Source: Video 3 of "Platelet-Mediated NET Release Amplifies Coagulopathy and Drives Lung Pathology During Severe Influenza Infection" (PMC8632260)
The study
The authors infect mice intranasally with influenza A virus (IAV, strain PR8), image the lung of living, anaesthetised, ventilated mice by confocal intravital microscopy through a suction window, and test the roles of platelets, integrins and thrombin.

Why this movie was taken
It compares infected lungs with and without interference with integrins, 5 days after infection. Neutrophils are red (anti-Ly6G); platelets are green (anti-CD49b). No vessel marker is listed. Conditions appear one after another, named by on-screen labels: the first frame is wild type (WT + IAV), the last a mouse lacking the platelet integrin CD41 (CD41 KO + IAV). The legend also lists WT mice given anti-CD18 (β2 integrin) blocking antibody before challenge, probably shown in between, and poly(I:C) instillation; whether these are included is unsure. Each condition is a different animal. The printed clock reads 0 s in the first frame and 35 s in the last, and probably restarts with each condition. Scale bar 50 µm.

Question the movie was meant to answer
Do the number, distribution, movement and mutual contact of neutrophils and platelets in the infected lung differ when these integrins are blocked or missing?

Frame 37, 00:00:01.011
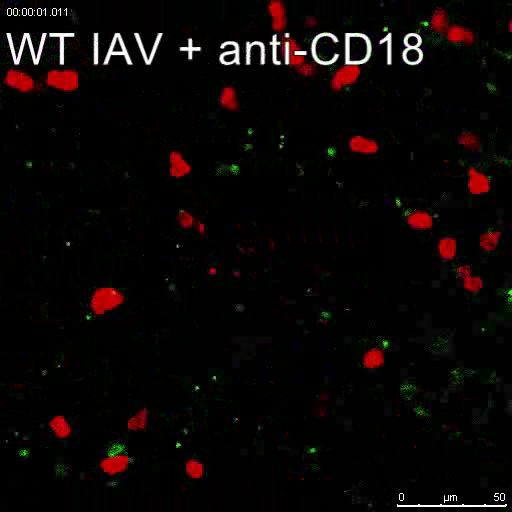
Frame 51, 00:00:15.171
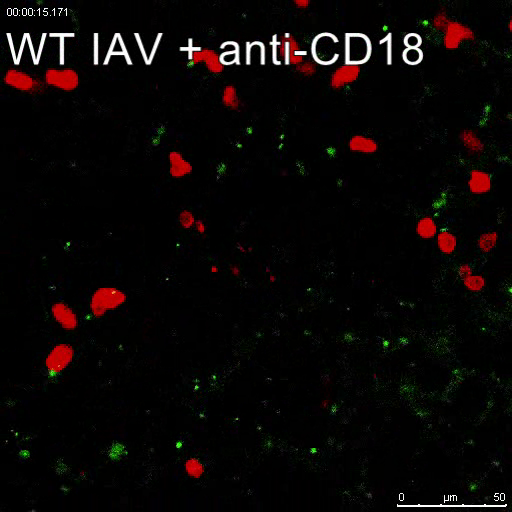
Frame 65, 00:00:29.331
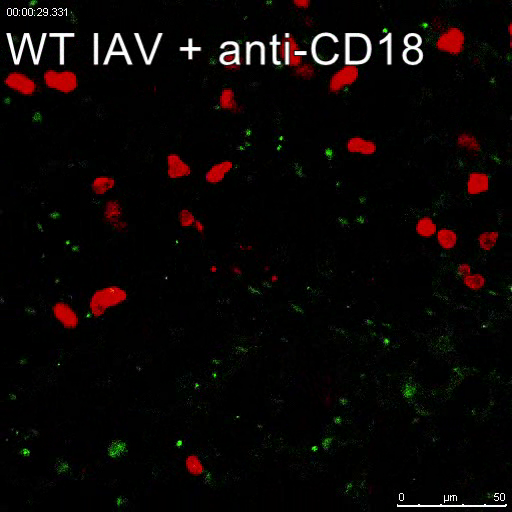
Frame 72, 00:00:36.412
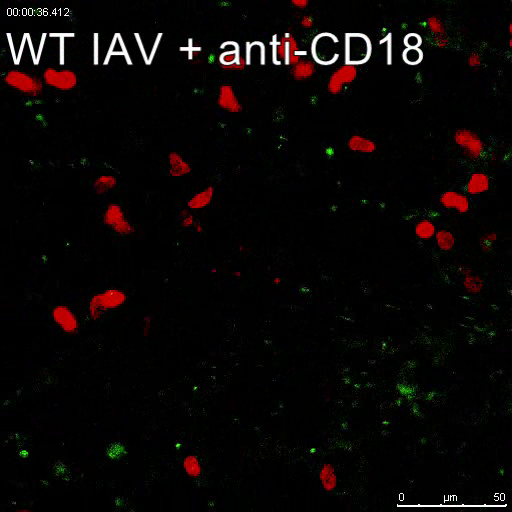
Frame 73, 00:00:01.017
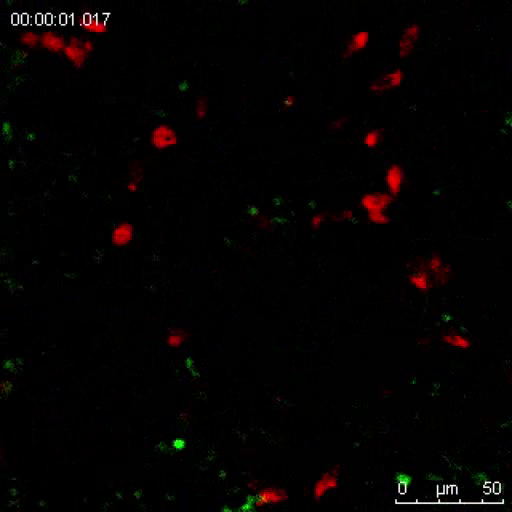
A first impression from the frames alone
CD49b lies closer to neutrophils than chance without CD41, but not under CD18 blockade. The summary's measurements show CD49b within about 1 µm of Ly6G above its shifted control in CD41 KO (6% against 2.5%) but below it under anti-CD18 (2% against 4%), although both lungs have similarly sparse CD49b. Established: Mac-1, which contains CD18, binds platelet GPIb, which CD41-null platelets should still carry. Inference: neutrophil CD18 may matter more for platelet–neutrophil pairing, and CD41 more for platelet–platelet build-up. In the KO frames, brief CD49b visits do tend to occur beside residents. One field each and shared septal layout leave this weak.

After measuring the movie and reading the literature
Platelet–neutrophil pairing difference rests on two spots
In the CD41-lacking lung, platelet signal looks unusually close to neutrophils only because 2 of 13 red sites, one neutrophil at the picture edge and one small fixed yellow speck, hold 80–89% of the contact pixels, so this movie does not show that the two integrins act differently on platelet–neutrophil pairing.

Two limits come first. Each condition is one field of one animal, and there is no vessel marker, so the refuting tests named by the first reader can only be approximated.

The reader proposed that neutrophil CD18 matters more for platelet–neutrophil pairing and platelet CD41 more for platelet–platelet build-up, because CD49b lay closer to neutrophils than chance in the CD41-deficient lung but not under CD18 blockade.

The raw numbers can be recovered. With printed text masked, 4.6% of CD49b pixels in the KO lie on or within about 1 µm of Ly6G against 2.2% after random shifts; under anti-CD18 it is 1.9% against 4.1%. Both lie inside the spread of their shifted controls.

The KO excess belongs to 2 of 13 red sites: a bottom-edge neutrophil with a platelet cluster beside it, and a small fixed yellow spot. They hold 84% of contact pixels. Blanking the two strongest sites in each lung, in data and control alike, leaves 0.8% against 2.4% in KO and 1.1% against 3.0% under anti-CD18, ratios 0.32 and 0.36. CD49b is enriched at 4 of 13 KO sites and 2 of 18 under anti-CD18; the per-site difference gives p = 0.60. Time-shuffled CD49b, which keeps platelets where they actually pass, gives nearly the observed value: 2.3% against 2.4% in KO, 1.8% against 1.5% under anti-CD18. Planted contacts for one tenth of green objects would raise the figure to 7–9%.

Some results lean the other way. With fixed spots kept, touching objects are 5.8% in KO and 4.5% under anti-CD18; without them 2.1% and 3.5%. The longest unbroken contact is 23 frames in KO and 6 under anti-CD18, but the 23 is the bottom cell. With so few sites a modest true difference could be missed.

Video 4, with neither intervention, gives ratios of 0.5 and 1.0 in its two fields. The blocking antibody was given once, five days before imaging; its remaining effect is unknown.

The paper plots aggregates and neutrophils for both interventions (Fig 2B,C), but platelet–neutrophil contact only for control, IAV and PAR4 antagonist (Figs 1I, 5E). Mac-1 loss is reported to lower platelet–leukocyte aggregates in histone lung injury, so the receptor idea is not new.

What survives is one KO neutrophil with a cluster beside it in 30 of 34 frames. Whether that is adhesion or shared lodging is untested.

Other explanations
(1) Neutrophil CD18 (Mac-1–GPIb) matters more for pairing than CD41: about 7%. For: raw direction, longer contact at one KO cell. Against: symmetric blanking and per-site test. Anti-CD18 was given once, 1 h before infection and five days before imaging, so whether CD18 was still blocked is unknown.
(2) Text, colour or display artefact as sole cause: about 5%. Lettering inflates unmasked counts and KO red is more diffuse, but the excess survives masking.
(3) Yellow KO spot as autofluorescent debris, or a platelet on a neutrophil fragment: cannot tell (red, green and some blue, fixed).
(4) YFP of the CD41-YFP knock-in leaking into the green display: unlikely since the legend gives AF647, not testable.

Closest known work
Nearest: PMC8632260 (source, opened): same interventions and movie; cites CD18 in platelet–neutrophil binding and CD41 in platelet–platelet bridging, plots no pairing comparison. PMC10988669 (abstract and part of Methods opened): Mac-1-null mice form fewer platelet–leukocyte aggregates in histone lung injury; same pathway, no CD41 arm, not influenza. PMC10906226 (passages opened): platelet-rich neutrophil aggregates in smoke-plus-flu lung; no match for integrin, Mac-1 or GPIb. PMC5946029 (passages opened): its reference list names GPIbα as Mac-1 counter-receptor (Simon 2000, not read). Left as new: nothing established; only the single KO cell described under novel_case.

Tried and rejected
Green-dominant against overlap-inclusive masks; three to six threshold pairs; cropped against nearly full field; torus shift, time-shuffle and occupied-space nulls; object counts; edge-to-annulus density (0–1 against 3–8 µm: CD18 0.83, KO 0.84, or 0.56 without spot); symmetric site blanking; site bootstrap and rank test; planted contacts. My first removal test dropped sites only from KO data, which biases it low; a check replaces it. Drift at most about 2 px in anti-CD18 and 1.6 px in KO. Dwell per single platelet not measured; contact runs per site were.

